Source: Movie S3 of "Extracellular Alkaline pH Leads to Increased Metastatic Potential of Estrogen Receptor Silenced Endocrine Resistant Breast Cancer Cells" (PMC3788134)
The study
The authors compare human breast cancer lines that express the estrogen receptor (ER) with lines derived from MCF-7 in which ER was silenced by shRNA. They test how a change in extracellular pH affects cell shape, signalling, motility and invasion.

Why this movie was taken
It is a reference recording of the parental, ER-positive MCF-7 line; a companion movie shows an ER-silenced line, IM-26. No drug or pH treatment is mentioned for this movie. For general growth imaging, the methods describe monolayers grown overnight in a flask in DMEM, then kept at 37°C in 5% CO2 (normal pH 7.4) on a live cell imager, at 20x, with one image every 5 min over 72 h, combined into a video of 14 h. It is not certain that this file follows exactly that timing. Single panel, greyscale transmitted light (it looks like phase contrast), no fluorescent marker described. No clock or scale bar is visible in the frames supplied.

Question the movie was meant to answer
How do the shape, attachment and number of MCF-7 cells change, if at all, during ordinary culture?

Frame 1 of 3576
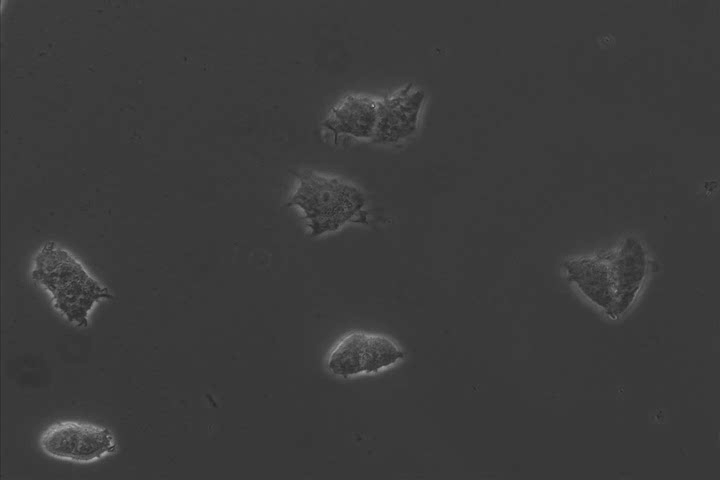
These MCF-7 cells are luminal breast carcinoma cells that still behave much like epithelium. In other work they hold neighbours together through E-cadherin junctions, grip the substrate through integrin adhesions tied to actin, and proliferate in response to estrogen acting through ER. That combination usually makes them grow as compact, cohesive islands, with little single-cell migration. Here they are untreated, so the movie sets the baseline for shape, attachment and number against which the ER-silenced line is compared.

At the start the culture is very sparse: six separate cells or tiny clusters sit on mostly bare substrate, so growth is limited by neither space nor crowding. Most cells are attached and moderately spread, with dark, flattened bodies and angular outlines. The short spikes at their corners, clear on the cell in the close-up, are probably filopodia or retraction fibres anchored to the plastic; a still cannot say which. At least two clusters, and probably a third, look like pairs joined along a seam, either sister cells that stayed together after division or neighbours that adhered. The smooth oval cell or pair with the brightest phase halo is probably thicker and less spread, but its internal texture gives no clear sign of mitosis. No cell looks detached or fragmented.

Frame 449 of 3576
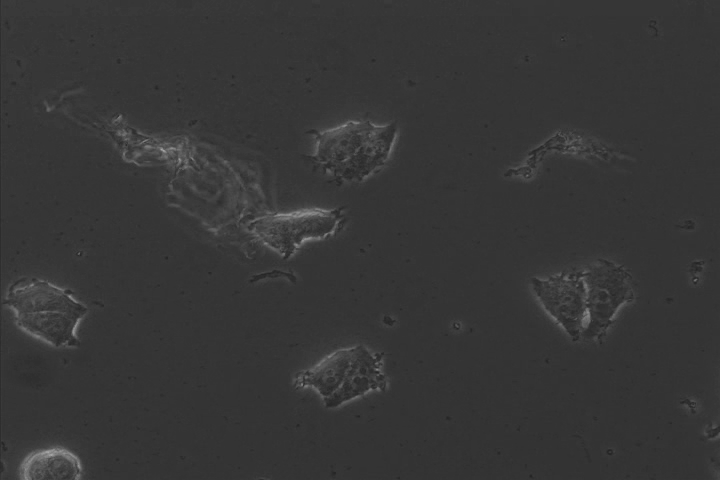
The lone central cell has completed mitosis, the first clear division in this culture. It stayed flat, then drew in its edges and became a bright, smooth sphere. In other cells this reflects disassembly of focal adhesions and stiffening of the actomyosin cortex, which makes room for the spindle. It then pinched into two daughters, one flattening before the other, and both have now respread as a joined, elongated body whose boundary is hard to see. This shows how at least some pairs can arise: sisters stay in contact, probably through cadherin junctions.

The other groups change outline and drift only slightly. The rightmost pair has opened a gap along its seam but remains attached. The leftmost body now shows a seam; since no rounding was seen there, it was probably already a pair. The bright oval cell stayed domed throughout without dividing, favouring weak spreading over mitosis. The fibrous sheet beside the dividing cell arrived abruptly and is probably debris; it did not prevent division.

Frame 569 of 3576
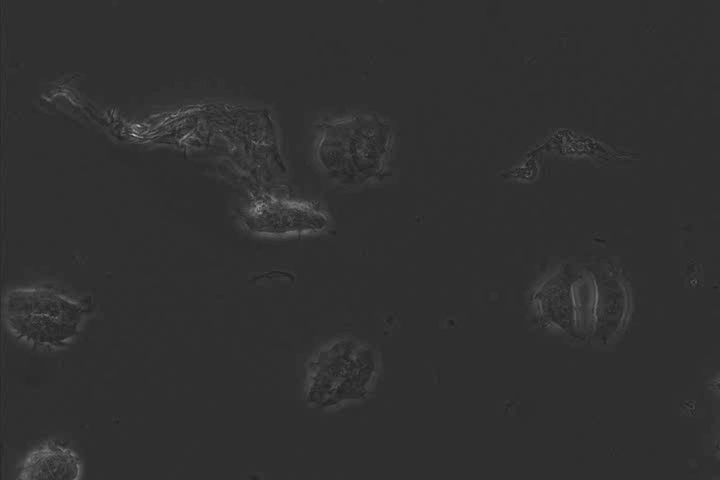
The MCF-7 cells stay in interphase over this interval, reshaping their edges while keeping their partners, and none rounds up to divide. The new central daughters remain together. Their shared body shifts between two-lobed, spindle-like and blunt outlines, with a notch partway along it that probably marks their boundary. Corners and spikes come and go, suggesting repeated actin-driven protrusion and contraction with little net travel.

The rightmost pair shows that contact is dynamic: its gap narrows, lengthens and changes shape as the facing edges pull in and re-extend, yet neither cell leaves. Contractile tension working against remaining cadherin contacts could explain this, though the junctions themselves are not visible. The left and lower pairs keep a seam through most of the interval.

The final focus loss softens outlines and exaggerates halos, so the apparent rounding and wider gap are not evidence of detachment. The fibrous sheet folds away from its earlier spread but still touches the daughters; cell pulling or medium movement could be responsible.

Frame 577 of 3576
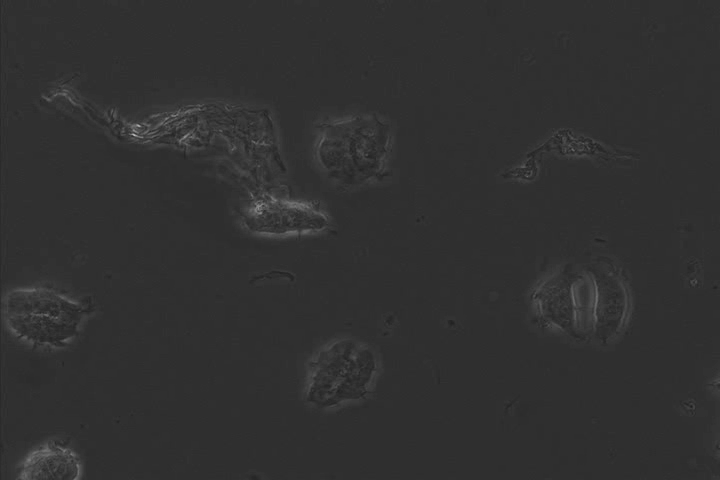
Nothing can be learned about change over this interval, because both ends show the same recorded image: each exposure is held for about seven frames of the file. The stillness of the MCF-7 cells is therefore not evidence that their adhesions and edges turn over slowly.

The image still shows the state of the culture. No cell is rounded for mitosis, every group has its partners, and all cells remain on the substrate. The rightmost pair has a wide, smooth-edged gap between its facing edges. The gap is probably a real separation, though the soft focus widens its halo; the two cells seem held close at its ends. The central daughters lie together against the fibrous sheet.

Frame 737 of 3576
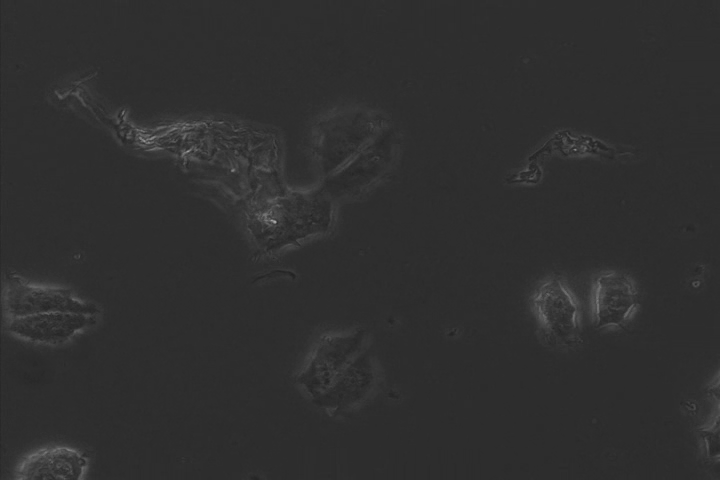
The MCF-7 cells remodel their contacts in both directions over this interval, joining one neighbour and letting go of another, and none is seen to round up for mitosis. The central daughters change from a narrow spindle to a broad, flat, many-cornered body. Their spreading edge reaches the group above them and stays against it, making the start of a larger island. Protrusion followed by cadherin adhesion would explain this, though the junction itself cannot be resolved.

That upper group now shows a clear diagonal seam, as does the lower one. With no rounding seen, both were probably already pairs.

The rightmost pair separates, touches again at a narrow central point, then parts completely, both cells remaining spread on the substrate. This goes beyond the earlier reading that they stay attached: their contact is reversible, probably because edge contraction outpulls a small junction. Separation without travel means little dispersal. A cell edge also extends into view at the lower right, so it is not a new division.

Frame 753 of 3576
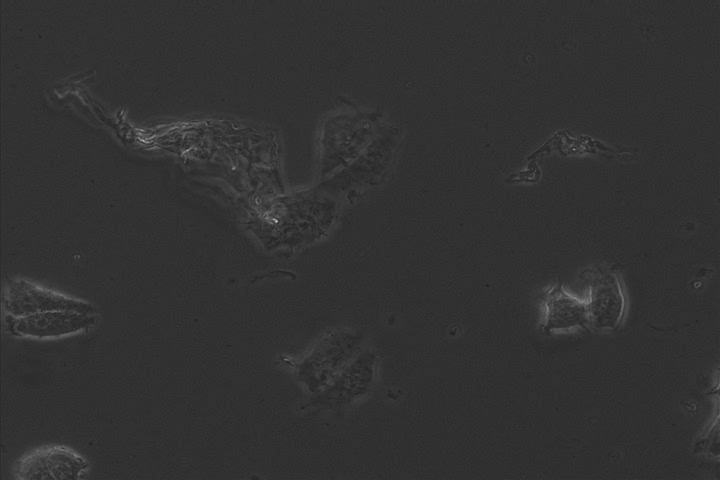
The separated cells of the rightmost MCF-7 pair find each other again. They first touch at a narrow point near their lower ends, the left cell drawn out toward its partner, and then the contact widens upward until only a V-shaped notch remains. As it widens, the left cell changes from a narrow wedge to a broad, blunt body. Protrusions probably make first contact, after which cadherin adhesion and local actin remodelling, known to expand contacts in other epithelial cells, could zip the edges together. The parting described earlier was therefore temporary; staying close lets cells recover a lost contact.

The central daughters keep their new contact with the group above, so that junction outlasts the initial touch. The leftmost pair smooths into a tapered wedge without losing its seam. Seams in the upper and lower groups grow fainter, perhaps through closer apposition or flattening, though focus shifts could also do this. No cell rounds up or divides.

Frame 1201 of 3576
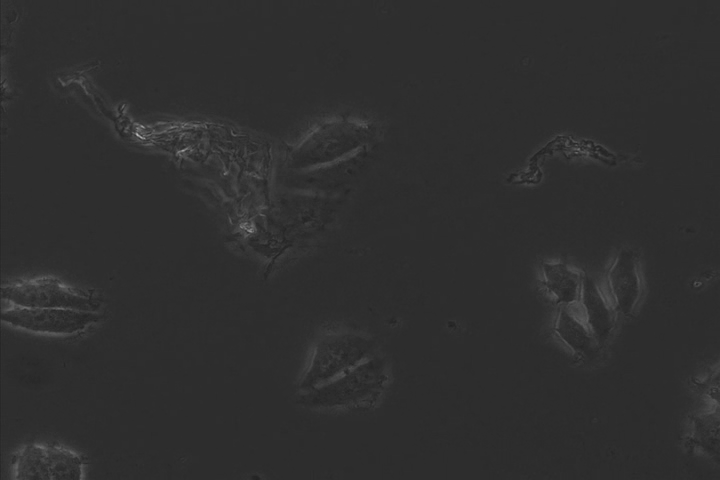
Both cells of the rightmost MCF-7 pair divide almost together, turning two cells into four. One retracts from the substrate into a bright, smooth sphere and the other follows a few images later, still touching it. A dark band then lies across each sphere, probably the chromosomes lined up at metaphase. Both cells pinch in two within one or two recorded images of each other, and the four small daughters pack around a common centre. Such close timing suggests the two were sisters sharing a cell-cycle schedule, though chance is possible. Even fully rounded, they kept contact, so mitosis did not scatter them.

Respreading is slower than cleavage. The four flatten, grow corners and then elongate, opening gaps while staying linked at narrow points. The outermost now appears barely attached, so this young island is looser than a mature epithelial sheet, probably because adhesion to the plastic and edge contraction compete with small new junctions.

The central daughters remain spread against the group above. Seams there and in the lower group are distinct again, so their earlier fading was reversible, through changing apposition or focus. No other cell is seen dividing.

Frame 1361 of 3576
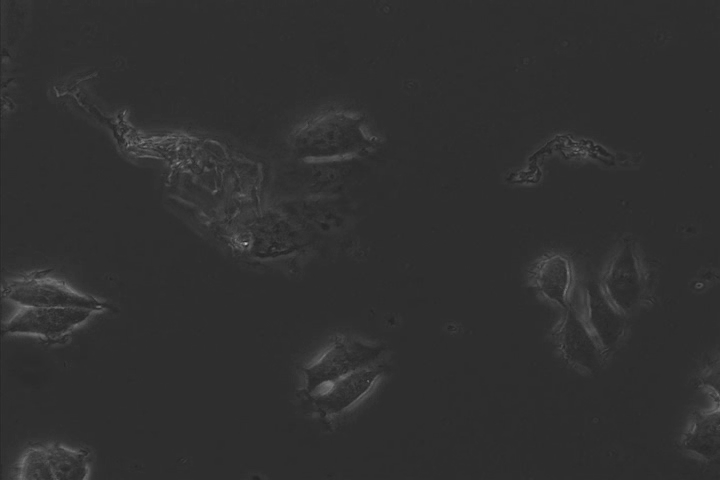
The MCF-7 cells keep their groups together but pull locally on the contacts within them, and none rounds up or divides. In the leftmost pair the seam stays straight while the outer edges push out and withdraw spikes. Both cells finally taper to a shared point at one end of the seam, as a small wedge opens at the other. The lower pair likewise opens a rounded gap at one end, which persists while the rest of the seam holds. Probably actomyosin tension peels back the weaker ends of a junction while its better-anchored stretches resist.

The upper cell repeatedly narrows and broadens. The bright cleft below it is the upper pair's own seam, which has persisted since the pair lay apart from the central daughters. Its partner has flattened against those daughters, so the three now form one sheet beneath it. The seam widens into a rounded gap and narrows again, so this contact is under changing pull.

The four recent daughters stay clustered, the outermost included. One draws into a teardrop with a narrow tail toward its neighbours, which looks like partial retraction, not mitosis. The fibrous sheet loosens into an open mesh beside the moving cell edges, consistent with cell pulling but not proof of it.

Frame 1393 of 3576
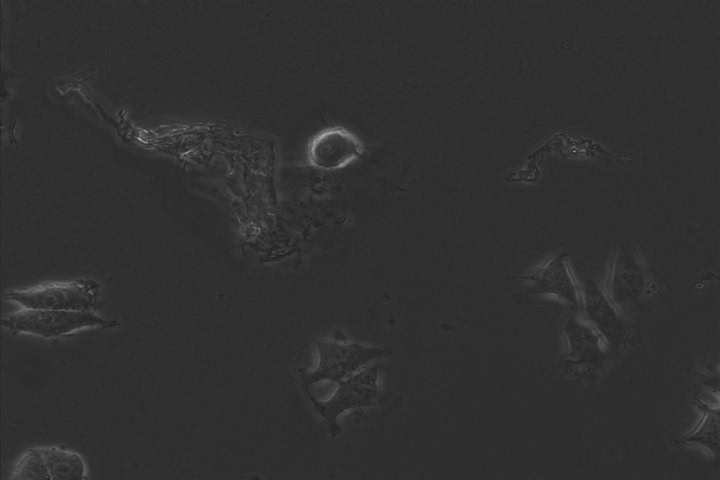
The upper MCF-7 cell lets go of most of its hold on the substrate and rounds up, most likely entering mitosis. It first contracts from a broad, flat body into a peaked, then domed one, while the seam separating it from the flat cells below brightens and widens. It then becomes a compact sphere with a strong halo, a quicker step than the gradual doming. A thin line left beside it may be a retraction fibre. No cleavage is visible yet, so detachment remains possible. Only one sphere forms because its partner lies flat on the other side of the seam and stays in interphase; the two members of this pair are therefore out of step.

The teardrop-shaped daughter in the cluster of four respreads into an angular cell without dividing, confirming that its narrowing was reversible retraction. The lower pair's gap enlarges while the rest of its seam holds, and the leftmost cells change shape but keep their straight contact. The fibrous sheet shifts as the upper cell rounds, perhaps through released tension or medium movement.

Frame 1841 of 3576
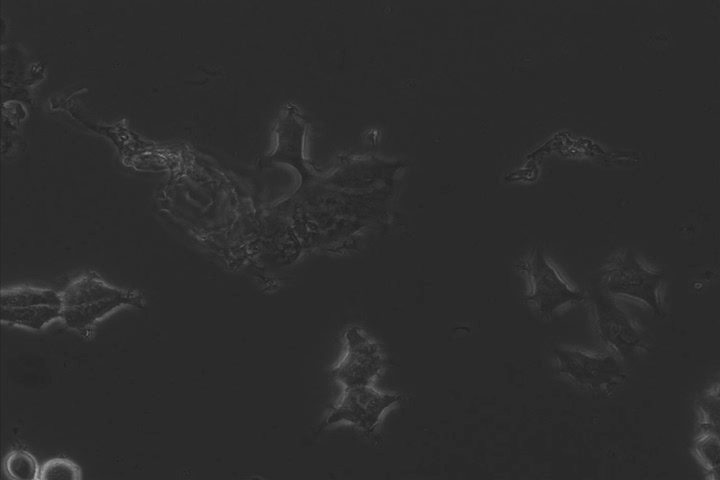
The MCF-7 population enters a wave of proliferation, and the daughters stay beside their sisters. The rounded upper cell does divide, resolving the earlier doubt about detachment: it pinches into two small bodies, which flatten. One later stretches away from the flat cells below, around a smooth rounded gap, but keeps a narrow link, probably under tension.

Both members of the leftmost pair divide, one after the other. The first becomes a bright sphere against its flatter partner and splits into two small spheres; as these flatten, the partner bulges out, rounds and splits in turn. Each mitotic cell is held by interphase relatives, and the group respreads as four joined cells.

At the lower left, the domed body is a pair with a clear seam. One member rounds and gives way to a smaller sphere with another body beside it at the field edge, so it probably divides. The other ends as a full sphere, likely entering mitosis. Cells at the right edge also round up, only partly in view.

The lower pair closes its gap and rearranges until its cells meet at a narrow waist, so peeled contacts can reseal without division. The four right-hand daughters remain loosely clustered.

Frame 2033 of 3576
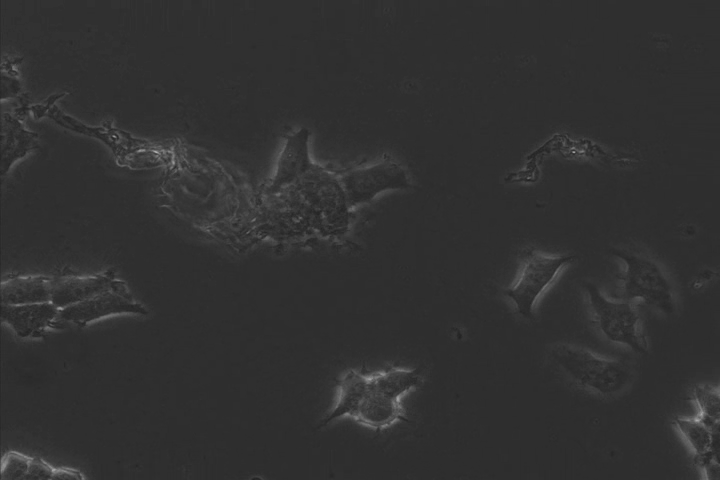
The lower pair of MCF-7 cells becomes a trio as one member divides on top of its spread partner. The upper cell domes against a sharpening seam, then becomes a bright sphere that keeps its hold on the flatter partner. It stays round for about ten recorded images, cleaves into two small spheres, and the daughters flatten into a compact, spiky cluster. The partner is still spread when this happens but begins to dome at the end, so it may be following its neighbour into mitosis after a delay. The contact survives rounding, probably through retained cadherin junctions, so division enlarges the island directly.

The rounded right member of the lower-left pair furrows into two lobes, confirming mitosis, and these flatten beside its neighbour with clear seams. The leftmost group shows crossing seams, as expected for its four cells.

In the central island, a gap between two projecting cells opens and then largely closes, as their edges pull and respread. The four right-hand daughters loosen further: one side cell and the lowest now look separate, but neither travels far.

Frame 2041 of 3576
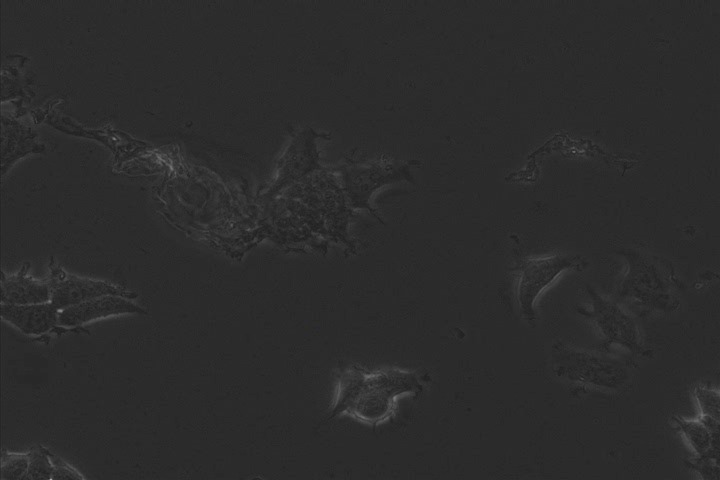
The MCF-7 cells mostly remodel their edges after the wave of division, and none cleaves in this short interval. The exception is the trio, where the member that has not yet divided stays domed with a smooth, rounded margin while its neighbours spread flat arms beside it. It is probably rounding for mitosis, though simple contraction is possible this early.

The leftmost group's four cells meet around a small bright gap. Its inner seams hold while short, curled protrusions appear along its free edges, so activity is concentrated where cells lack neighbours. These are probably actin-driven ruffles or filopodia, though a focus shift that dims the halos may make them easier to see.

The separated cell at the side of the right-hand cluster bends from a four-cornered body into a crescent, its ends still extended. Actomyosin contraction between anchored ends could draw in the free edge this way. A similar smooth concavity deepens in the right projecting cell of the central island, which stays attached.

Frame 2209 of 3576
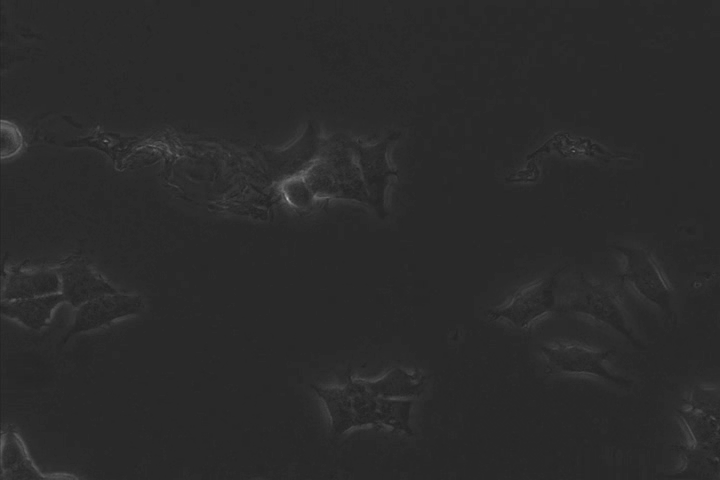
The last undivided member of the lower trio goes through mitosis, making a group of four MCF-7 cells. Its dome rounds into a sphere held among flat neighbours, then splits into two small spheres, which flatten until the cells form a broad, many-cornered sheet with crossing seams. It divides about eighteen recorded images after its neighbour, so the original pair was staggered but not far out of step.

A cell in the central island, bordering the fibrous sheet, gives up most of its spread area. Its free edge pulls into a smooth, bright arc that holds for a while. The arc then shrinks to a small bright sphere, with a second, lower dome beside it against the flat neighbours. This may be a cell that has just divided, but no furrow is clearly seen and two retracting neighbours are possible. At the left edge of the field, a spread cell beside the fibrous strand has likewise become a haloed sphere, probably rounding for mitosis, though it is only partly in view.

In the right-hand cluster, the crescent cell straightens into a spindle, then broadens and points toward its former neighbours, so its bending was reversible; renewed contact is uncertain. The leftmost group keeps its inner seams while a rounded notch opens between its lower cells, probably another junction end peeling under tension.

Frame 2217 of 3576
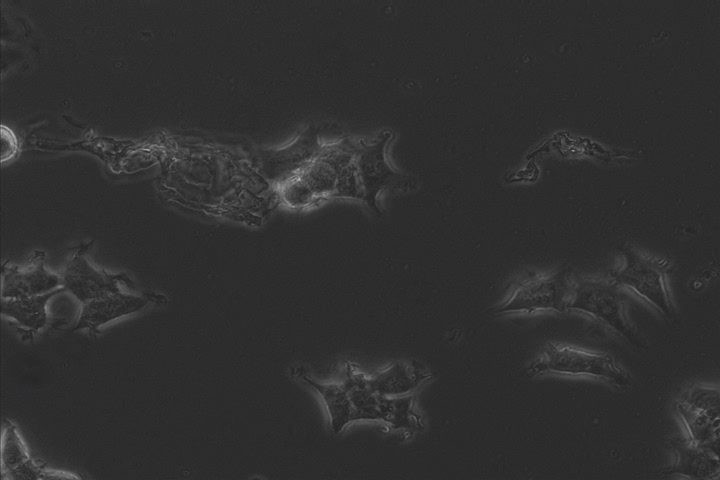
The MCF-7 cells keep remodelling their edges and contacts, and no new furrow appears. Sharper focus makes fine structures clearer, so not every newly visible spike is new growth. In the right-hand cluster, the former crescent cell now seems to meet its middle neighbour at an upper corner, making a loose chain of three. This favours renewed contact, although a junction cannot be resolved. The lowest cell stays separate but spread.

In the central island, two rounded bodies now sit side by side at the free margin, the smaller one next to the fibrous sheet. Daughters of one recent division are the likelier reading; two neighbours drawing in together is the alternative. The sphere at the left edge also stays round.

In the leftmost group, the notch between the lower cells becomes a broader, rounded gap, while the cells remain joined above it. The lower island of four bows its edges inward between pointed, anchored corners, and curled protrusions appear along its free margin. Actomyosin tension between adhesions, alongside actin-driven protrusion, probably produces both shapes.

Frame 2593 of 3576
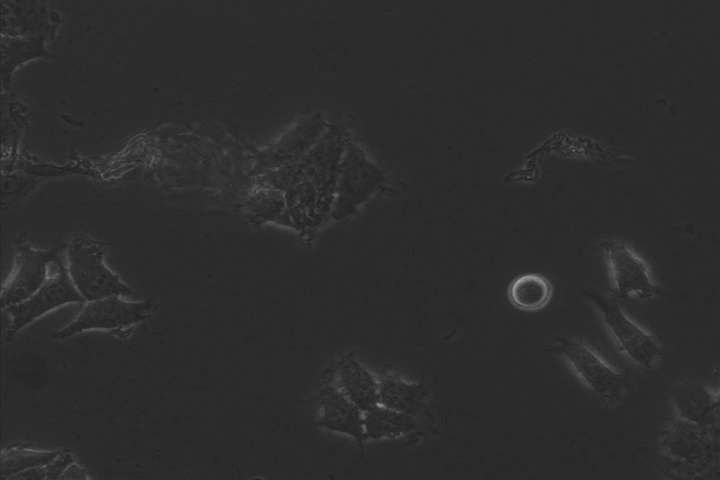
One of the four right-hand MCF-7 daughters enters mitosis again, alone. It is the side cell that earlier bent into a crescent. It first separates from its neighbours, narrows to a spindle, domes, and finally becomes a smooth, haloed sphere with no cleavage yet visible. Its three relatives stay spread, so the four have not kept exact pace. The chain's renewed contacts proved brief: the lower two touch once more, then part. Unlike earlier mitotic cells in groups, this one has no visible neighbour holding it.

The two rounded bodies in the central island become touching spheres of similar size, then flatten back in, leaving new bright seams where they met. A division is therefore probable, though the furrow itself was not clear. That island spreads into a compact polygon as its concave edges fill out. The leftmost group closes its wide lower gap, while a small one remains higher up. The lower island extends arms, then draws together with its four cells meeting at crossing seams. Flat cells replace the left-edge sphere, consistent with post-mitotic respreading.

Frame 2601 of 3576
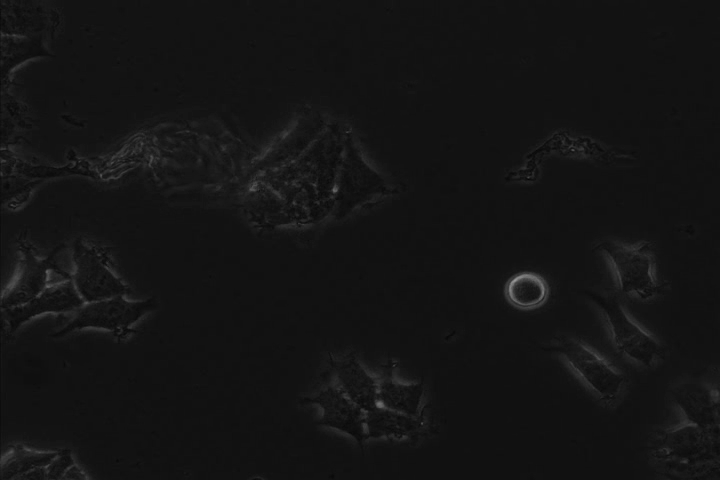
The right-hand mitotic candidate holds its rounded shape, a smooth sphere with no cleavage furrow, so it is probably still before cytokinesis; a detached, non-dividing cell is not excluded. Its three relatives stay spread but apart. The upper one broadens into a four-cornered body and the middle one narrows at its waist, which fits tension between anchored corners.

The main remodelling is at free edges and junction ends. In the leftmost MCF-7 group, the small gap becomes triangular, bordered by a thin dark strand of cell material. This is probably a protrusion or a stretched contact, while the other seams hold. The flat cells at the left edge show a lobe with a curled tip, probably an actin-driven ruffle. The four-compartment lower island pulls its margin into arcs between spikes, and the central island blunts its lower corner, so the recent tightening was partly reversible. Dimmer lighting hides faint flat margins, so small losses of spread area are uncertain.

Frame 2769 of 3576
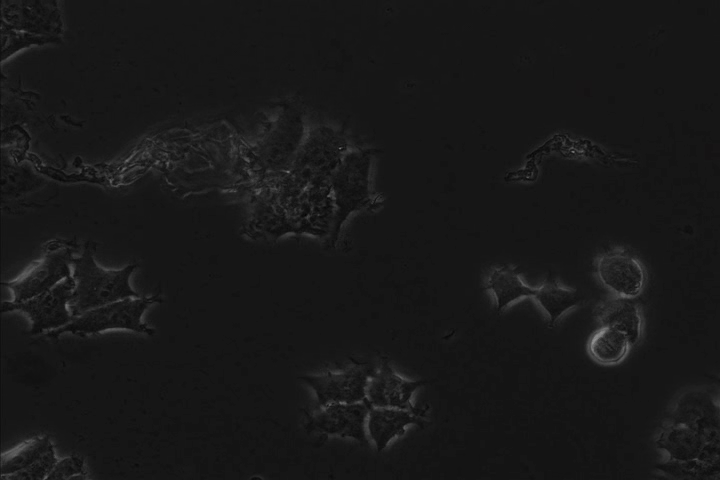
The isolated right-hand MCF-7 cell completes cytokinesis, settling the doubt about detachment. It stays spherical, pinches into two touching spheres, then the daughters press back together before flattening. Respreading is again the slower phase: one daughter stretches out first, and both end as angular cells joined by a narrow bridge, either a small adhesion or a remnant of the cytokinetic link.

Its lowest relative first re-forms contact with the middle cell, then rounds into a haloed sphere against it, probably entering mitosis, with no furrow yet. The upper relative domes and comes to touch the middle cell. That could be early rounding or simple retraction. The relatives' cell cycles therefore seem staggered, not wholly unrelated, and their lost contacts remain recoverable.

In the lower island a wide gap opens and reseals, leaving the four cells meeting at a cross. The leftmost group closes most of its triangular gap, while the central island spreads a lobe beside the fibrous sheet.

